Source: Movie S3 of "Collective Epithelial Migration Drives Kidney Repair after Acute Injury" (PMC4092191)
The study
The authors use a violet (405 nm) confocal laser to destroy a short stretch of the pronephric kidney tubule in living, anaesthetised zebrafish embryos and larvae that express GFP in the tubule. They then follow the tissue by time-lapse confocal microscopy. The laser dose was chosen to kill the exposed tubule cells; it also bleaches their GFP at first, by about 50%.

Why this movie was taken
It is one of several recordings from different GFP lines, ages and tubule regions. This one is a 6 days post-fertilisation larva of the ET33d10 line, injured in the region of the proximal convolution (proximal convoluted tubule). Green is GFP, marking kidney tubule epithelium; the paper does not say what GFP-positive cells outside the tubule are. Single panel; each frame is a flattened confocal stack. Frames are 12 min apart, 66 frames, about 13 h in all. The delay between laser treatment and the first frame is not stated. No clock or scale bar is printed.

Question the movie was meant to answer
What does the remaining tubule epithelium do in the hours after a segment is destroyed?

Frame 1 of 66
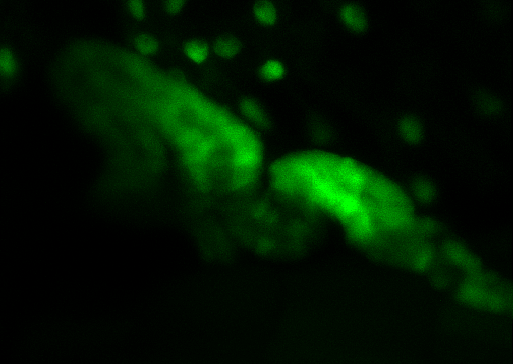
The zebrafish pronephros is a working kidney at 6 days: a glomerulus filters blood into paired tubules, each a single layer of polarised epithelial cells around a lumen. In the proximal convoluted tubule, brush-border cells reclaim solutes and protein from the filtrate, while cilia help drive fluid toward the cloaca. Tight junctions and a basement membrane keep this tube sealed, so killing a stretch should both open the barrier and interrupt flow. The experiment asks how the surviving epithelium responds: by moving, spreading, dividing or staying put.

Here the ET33d10 GFP reporter shows two thick, bright lengths of tubule whose facing ends are smooth and rounded, separated by a narrow dark gap. Beneath the gap lies a dim, patchy mass, and the tubule on the far side thins into faint, broken-looking pieces. The laser site is not marked. The dim mass could be bleached, dying epithelium, but also a deeper loop of the convolution; likewise, the gap may be a break or only a fold between coils. Low GFP alone does not prove death, since the laser also bleaches.

Separate rounded GFP-positive cells lie outside the tubule. Their identity is unknown; leukocytes are one possibility, to be tested by whether they move.

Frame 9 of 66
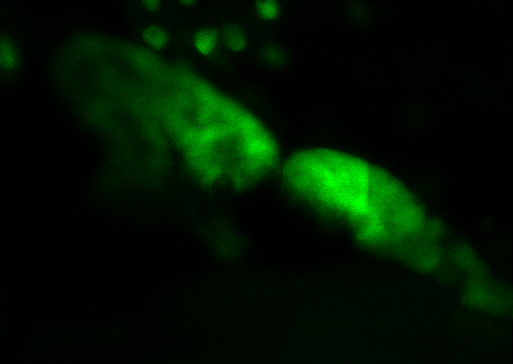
The injured stretch of tubule disintegrates first: the dim mass beneath the two bright lengths opens into a hollow, ring-like shape within 12 minutes, breaks into ragged pieces by 24, and has lost nearly all its GFP by about 36 minutes. A short stalk hanging from the distal length's rounded end is gone by about 48 minutes. Neighbouring epithelium stays bright, so this is neither general bleaching nor simple defocus. Probably the dying cells' membranes fail, and the dead segment loses its hold and crumbles away; in other recordings of this injury the bleached segment likewise breaks up and drops out. This argues against an intact deeper loop, although a faint remnant persists.

The surviving epithelium has not clearly begun to migrate. Both lengths shift about as far as the rounded cells outside and the body-wall muscle beneath, which suggests mostly whole-sample drift. By about 84–96 minutes the proximal length's smooth lower edge has become ragged, with small points; these could be early protrusions or cell damage.

The rounded cells keep their arrangement, as similar cells do for hours in another recording of this line, which weakens the idea of actively crawling leukocytes; several fade on one side, probably leaving focus.

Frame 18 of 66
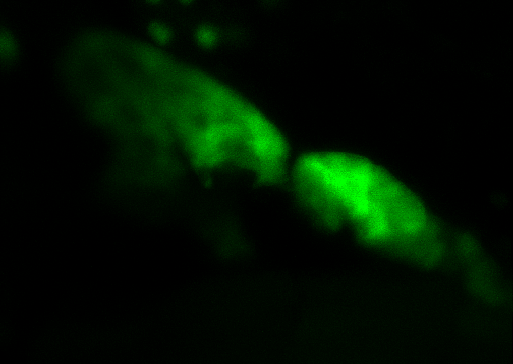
The surviving epithelium is now reshaping where it borders the destroyed tissue, probably as cells at the broken edge are lost or pull back while their neighbours spread. The ragged underside of the proximal length hollows into an arch: the faint tissue in its middle disappears, leaving a broad lobe beside the gap and a small point on the other side. The lobe is distinct by about 70 minutes into this interval and then persists, too steady for flicker. The distal length changes similarly, with a dim lobe and a notch forming under its rounded end.

Both lobes point toward the cleared space, which fits early spreading, but death of the cells between them would also leave such prongs. Continued lengthening would favour migration.

The lengths have not approached each other: both move the same way, so the narrow gap stays almost unchanged. The remnant below fades further, and so do several rounded cells outside, so some of this dimming may be focus drift.

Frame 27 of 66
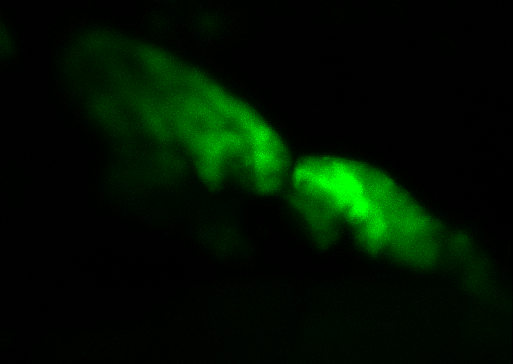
The epithelium bordering the destroyed stretch now appears to be spreading into the cleared space. Over these 108 minutes the distal length's dim lobe lengthens steadily into a taper, its tip advancing several times farther than the upper border of the same length shifts. The proximal length's thin point thickens into a blunt lobe and its partner beside the gap broadens downward, narrowing the arch between them. Prongs merely left behind by cell death should not lengthen, so active migration gains support. In other wounded epithelia, edge cells flatten and crawl by actin-driven protrusion while still attached to neighbours, which probably applies here.

A faint strand of GFP-positive tissue also spans the base of the narrow gap, but a projection cannot prove contact. Within the distal length, bright signal condenses into a band with a rounded bead, perhaps cells crowding or overlapping in depth.

The outside cells nearly vanish while the tubule stays sharp; a changing focal depth could also exaggerate the lobes' growth.

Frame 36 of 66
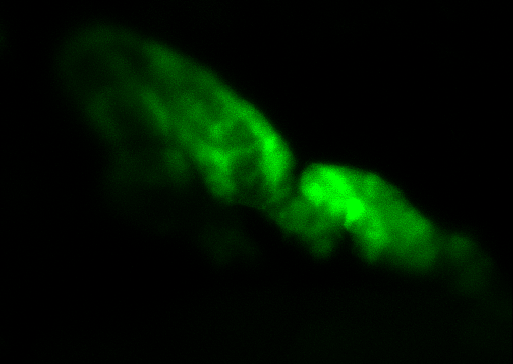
The surviving epithelium is now closing its broken edge and probably joining across the wound. In the proximal length, dim GFP-positive tissue fills the mouth of the arch within about 50–60 minutes, then persists, turning the open arch into a hollow bounded by brighter tissue. Such dim cover fits cells flattening into a thin sheet, though the hollow could also include lumen.

The distal lobe stops lengthening much at its tip and instead broadens toward the proximal length. The faint strand at the base of the gap thickens into a bridge, clear by about 70 minutes and wider by the end. The lobe's near edge gains roughly a third of a tubule width while the body-wall muscle hardly shifts along this axis, so drift cannot explain it; this favours migration, although the projection still cannot prove cell contact or a sealed lumen.

The lower border of this bridge is smooth and concave, which might reflect tension. However, contractile actomyosin bundles that occlude the cut end were found only in younger embryos, whereas older ones repair by migration (PMC6131511). The upper notch remains open and widens slightly, so the lengths are not simply being pulled together. Behind the lobe, the distal band resolves into rounded bright clumps, possibly crowded cells.

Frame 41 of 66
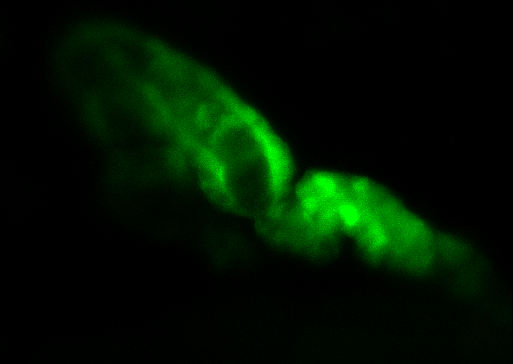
The proximal length is rounding its broken end into a closed-looking pouch, while epithelium from the distal length pushes beneath it. The strand dividing the proximal hollow fades over about 36 minutes, leaving one larger oval edged by a smooth rim. This could be lumen resealing and filling, since filtrate trapped upstream of a blockage should distend it. However, the outer contour barely widens, so cell rearrangement or a small focal shift could also explain it, and without a lumen marker a seal cannot be shown.

The distal lobe keeps advancing toward the proximal end as a blunt front, while the bright end above it hardly moves, which strengthens the case for migration. Its ragged lower point smooths into a rounded border, and the bright clumps behind it dim and separate, perhaps as crowded cells spread into the lobe.

A notch now divides pouch from lobe, so the earlier concave "bridge under tension" looks more like two overlapping fronts; joining remains unproven.

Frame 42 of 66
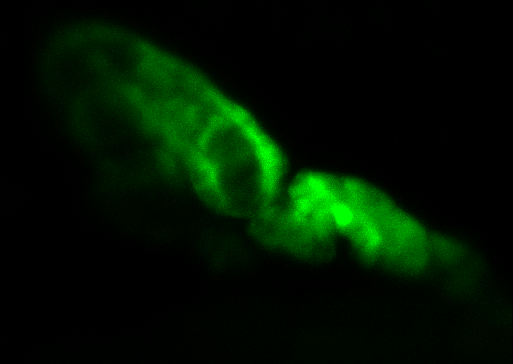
The epithelium holds its new arrangement over these 12 minutes. Pouch, lobe and rounded bright end all shift the same way, so most of the displacement is probably drift of the larva. The lobe's tip gains only marginally on the bright end behind it, too little to count as an advance from one interval.

The proximal pouch keeps its smooth rim and nearly the same size, so its rounding was not a passing flicker, but it shows no rapid swelling of the kind trapped filtrate might cause. Faint GFP persists across the upper part of the hollow, which fits a thin sheet of cells above or below it. The notch between pouch and lobe also remains, leaving their joining unproven.

The earlier suggestion that the distal clumps were dispersing needs narrowing: one compact bead stays intensely bright. It might be a rounded or dying cell, or several overlapping cells; this reporter cannot distinguish these.

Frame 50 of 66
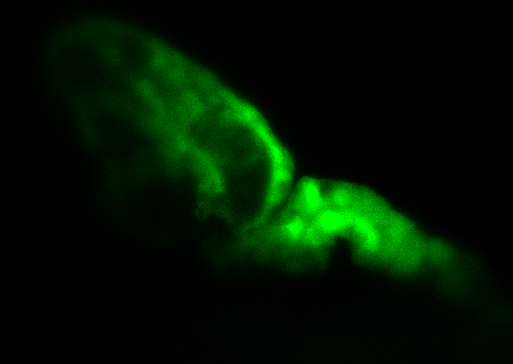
The two broken ends are probably joining along their lower sides, as the proximal wall beside the gap thins and distal epithelium pushes beneath it. That wall tapers down to meet the lobe, reducing the gap to an oblique slit, which fits cells flattening as they spread. The lobe's dim front extends farther under the proximal end, and bright tissue well behind it moves the same way, while the proximal length and the body-wall muscle shift slightly the other way. Drift therefore cannot explain the advance, and follower cells, not only the edge, seem to be migrating. Some of the front's apparent reach may be the old faint remnant, and overlap in depth still cannot be excluded.

The proximal pouch was not stably sealed, as I had suggested: its inner upper rim fades first, enlarging the hollow, then by about 60–84 minutes its lower rim becomes ragged and partly opens. Tiny rounded outlines there could be membrane blebs or protrusions. Trapped filtrate stretching a thinning wall would fit both the enlargement and the opening, but pressure is not reported here.

The distal bead broadens into an arched band while other bright clumps sharpen nearby, which favours crowded or overlapping cells over one dying cell.

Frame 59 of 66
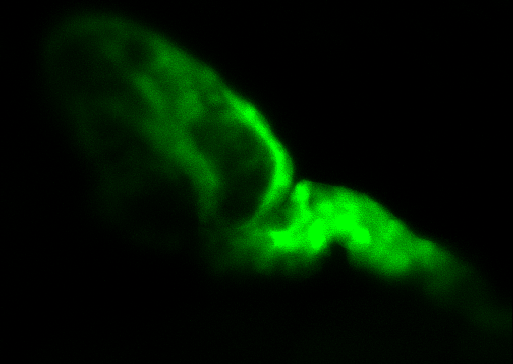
The distal epithelium is now feeding cell bodies forward into the lobe that crossed the wound, more than extending the lobe's tip. The dim front gains little, but the bright clumps behind it shift toward the proximal end, most of it over the first hour or so, while the proximal wall and the body-wall muscle barely move. The large bead elongates crosswise and the cell-like column at the rounded end narrows and leans forward, as expected of cells crowding and rearranging within a moving sheet. Migration by follower cells, not just a spreading edge, would explain this; no division is discernible.

Dim GFP fills much of the oblique slit and the upper notch narrows slightly, so the ends are probably in contact lower down, although overlap in depth remains possible.

The proximal pouch's ragged rim mostly smooths by about 60 minutes, and its inner wall finally reaches down to the lobe. The opening I described was therefore temporary, and those tiny outlines probably were transient blebs or protrusions. The hollow also becomes about a fifth wider between its walls, although the outer contour hardly changes. If it is becoming enclosed lumen, filtrate held upstream of the wound could be distending it, but the walls may simply be rearranging; flow is untested.

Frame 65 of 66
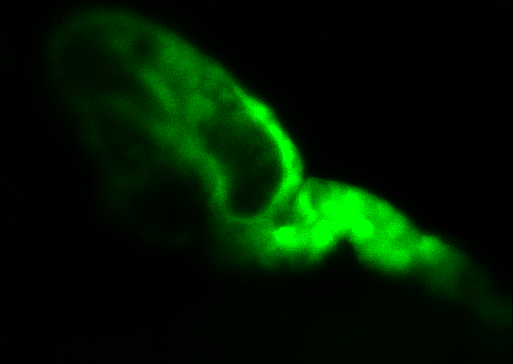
The proximal length is completing the rounded wall of its pouch, and that wall now rests on the epithelium that crossed from the distal length. About 36–48 minutes into this interval, a thin, smooth GFP-positive rim appears across the base of the hollow, joining its two side walls, and it persists. The interior darkens toward the base as the rim sharpens, as expected of an epithelium-lined lumen, although a small focal shift could contribute. The hollow keeps the width it had gained, so any distension has levelled off without yet being relieved.

The ends are still converging slowly. The proximal length moves with the body-wall muscle, probably by drift, while the distal length moves only about half as far or less, bringing the ends closer by less than a tenth of a tubule width. Its foremost clump rounds up and its bright link to the column behind dims, so cells are still rearranging locally.

The upper notch is almost shut, which supports contact between the ends. However, the new rim lies between hollow and lobe, so the tissues may have met without their lumens connecting. Over these 13 hours, repair fits migration and reshaping of surviving epithelium, without discernible division; restored flow remains untested.

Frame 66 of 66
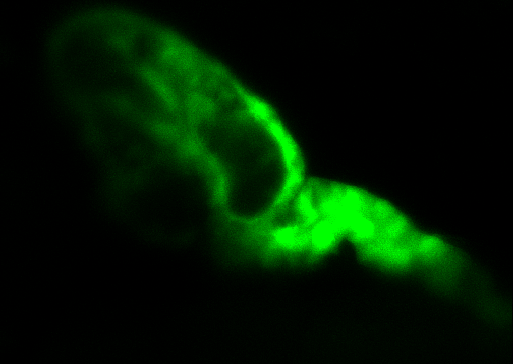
The repaired epithelium holds its arrangement over these last 12 minutes, so the rapid phase of migration has probably ended. The thin rim across the base of the proximal hollow persists with the same smooth curve, and the hollow neither widens nor reopens. That steadiness fits an epithelium-lined lumen closed on this side, though a single interval says little about pressure or flow.

The proximal end moves only marginally more than the distal one and the upper notch stays almost shut, so any remaining convergence is too slow to judge from one interval. Edge cells that meet often stop crawling in other wounded epithelia, so contact between the ends may explain the slowing. The foremost clump changes outline only slightly and stays linked to the column behind by dimmer GFP-positive tissue.

The movie therefore ends with the ends apparently touching but with tissue still lying between the hollow and the lobe, so a continuous lumen remains unshown.

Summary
The pronephric tubule is a single polarised epithelium around a lumen, so losing a stretch breaks both the barrier and the path for filtrate. The dim tissue beneath the two bright lengths, probably the injured stretch, broke up and lost most of its GFP by about 0.6 h. By about 3.4 h the bordering epithelium had become lobed, which cell loss alone could have caused. From 3.4 to 5.2 h the distal lobe lengthened into the cleared space, then broadened toward the proximal length (to 7 h). It advanced beneath the proximal end until about 9.8 h, with bright cell-like clumps moving forward behind it, most clearly from about 8 to 11.6 h. The proximal length meanwhile formed a thin-walled, widening pouch that partly opened at about 9–10 h. A smooth rim closed its base at about 12.3 h and persisted to 13 h, as the ends converged more slowly. The ends appear to touch; lumen continuity and flow are unshown. "Proximal" and "distal" are inferred, not marked.

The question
The surviving epithelium reshapes and spreads into the injured region, with the distal side advancing most and its bright clumps following the front, as in collective migration. The movie answers this partly. Frames 18–27 show the distal lobe lengthening; frames 27–50 show it extending toward and under the proximal end, far more than the body-wall muscle shifts, so drift cannot explain it. Frames 42–59 show bright tissue behind the front following, and frames 59–66 show apparent contact and slow convergence, not a proven stop. Individual cells cannot be tracked, overlap in depth and focal change remain possible, and there is no uninjured control. No division was discernible, but this reporter could miss it; in embryos, laser wounds of this tubule are repaired by migration independently of proliferation (PMC6131511).

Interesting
1. The two ends behave differently: the distal end sends out a crowded lobe, while the proximal end mainly forms a pouch. In embryos, cells downstream of the wound speed up a migration already running toward the glomerulus, while upstream cells must reverse (PMC9322613); a similar bias, or fluid load, might act here. The difference is clear here (one larva), its cause a guess. Membrane and nuclear reporters in several larvae, with filtration blocked in some, would test it.

2. The proximal wall beside the gap thins to about half around a darkening hollow (frames 34–50). The hollow widens by roughly 40% and the outer contour by a sixth between 7 and 11.6 h, then both level off. Trapped filtrate may stretch the wall, or its cells may flatten to spread. Other recordings of this injury show hollow compartments upstream of the wound, one described as obstructive dilatation, and obstructed nephrons expand and stretch their cells (PMC3399848), so distension is plausible but pressure is unmeasured. Injected fluorescent dextran, an apical marker and optical sections would show whether the hollow is lumen, fills, and connects downstream.

3. The distal clumps are brighter and more extensive by frames 59–66 than at the start. Between frames 54 and 66 the body-wall muscle brightens too, so focus or illumination probably contributes to that late rise; yet muscle ends dimmer than it began, so crowding, recovery from bleaching or a switched-on ET33d10 reporter may add to it. Confidence in any one is low. A second, constant fluorophore, photoconverted cells and ratio imaging would separate them.

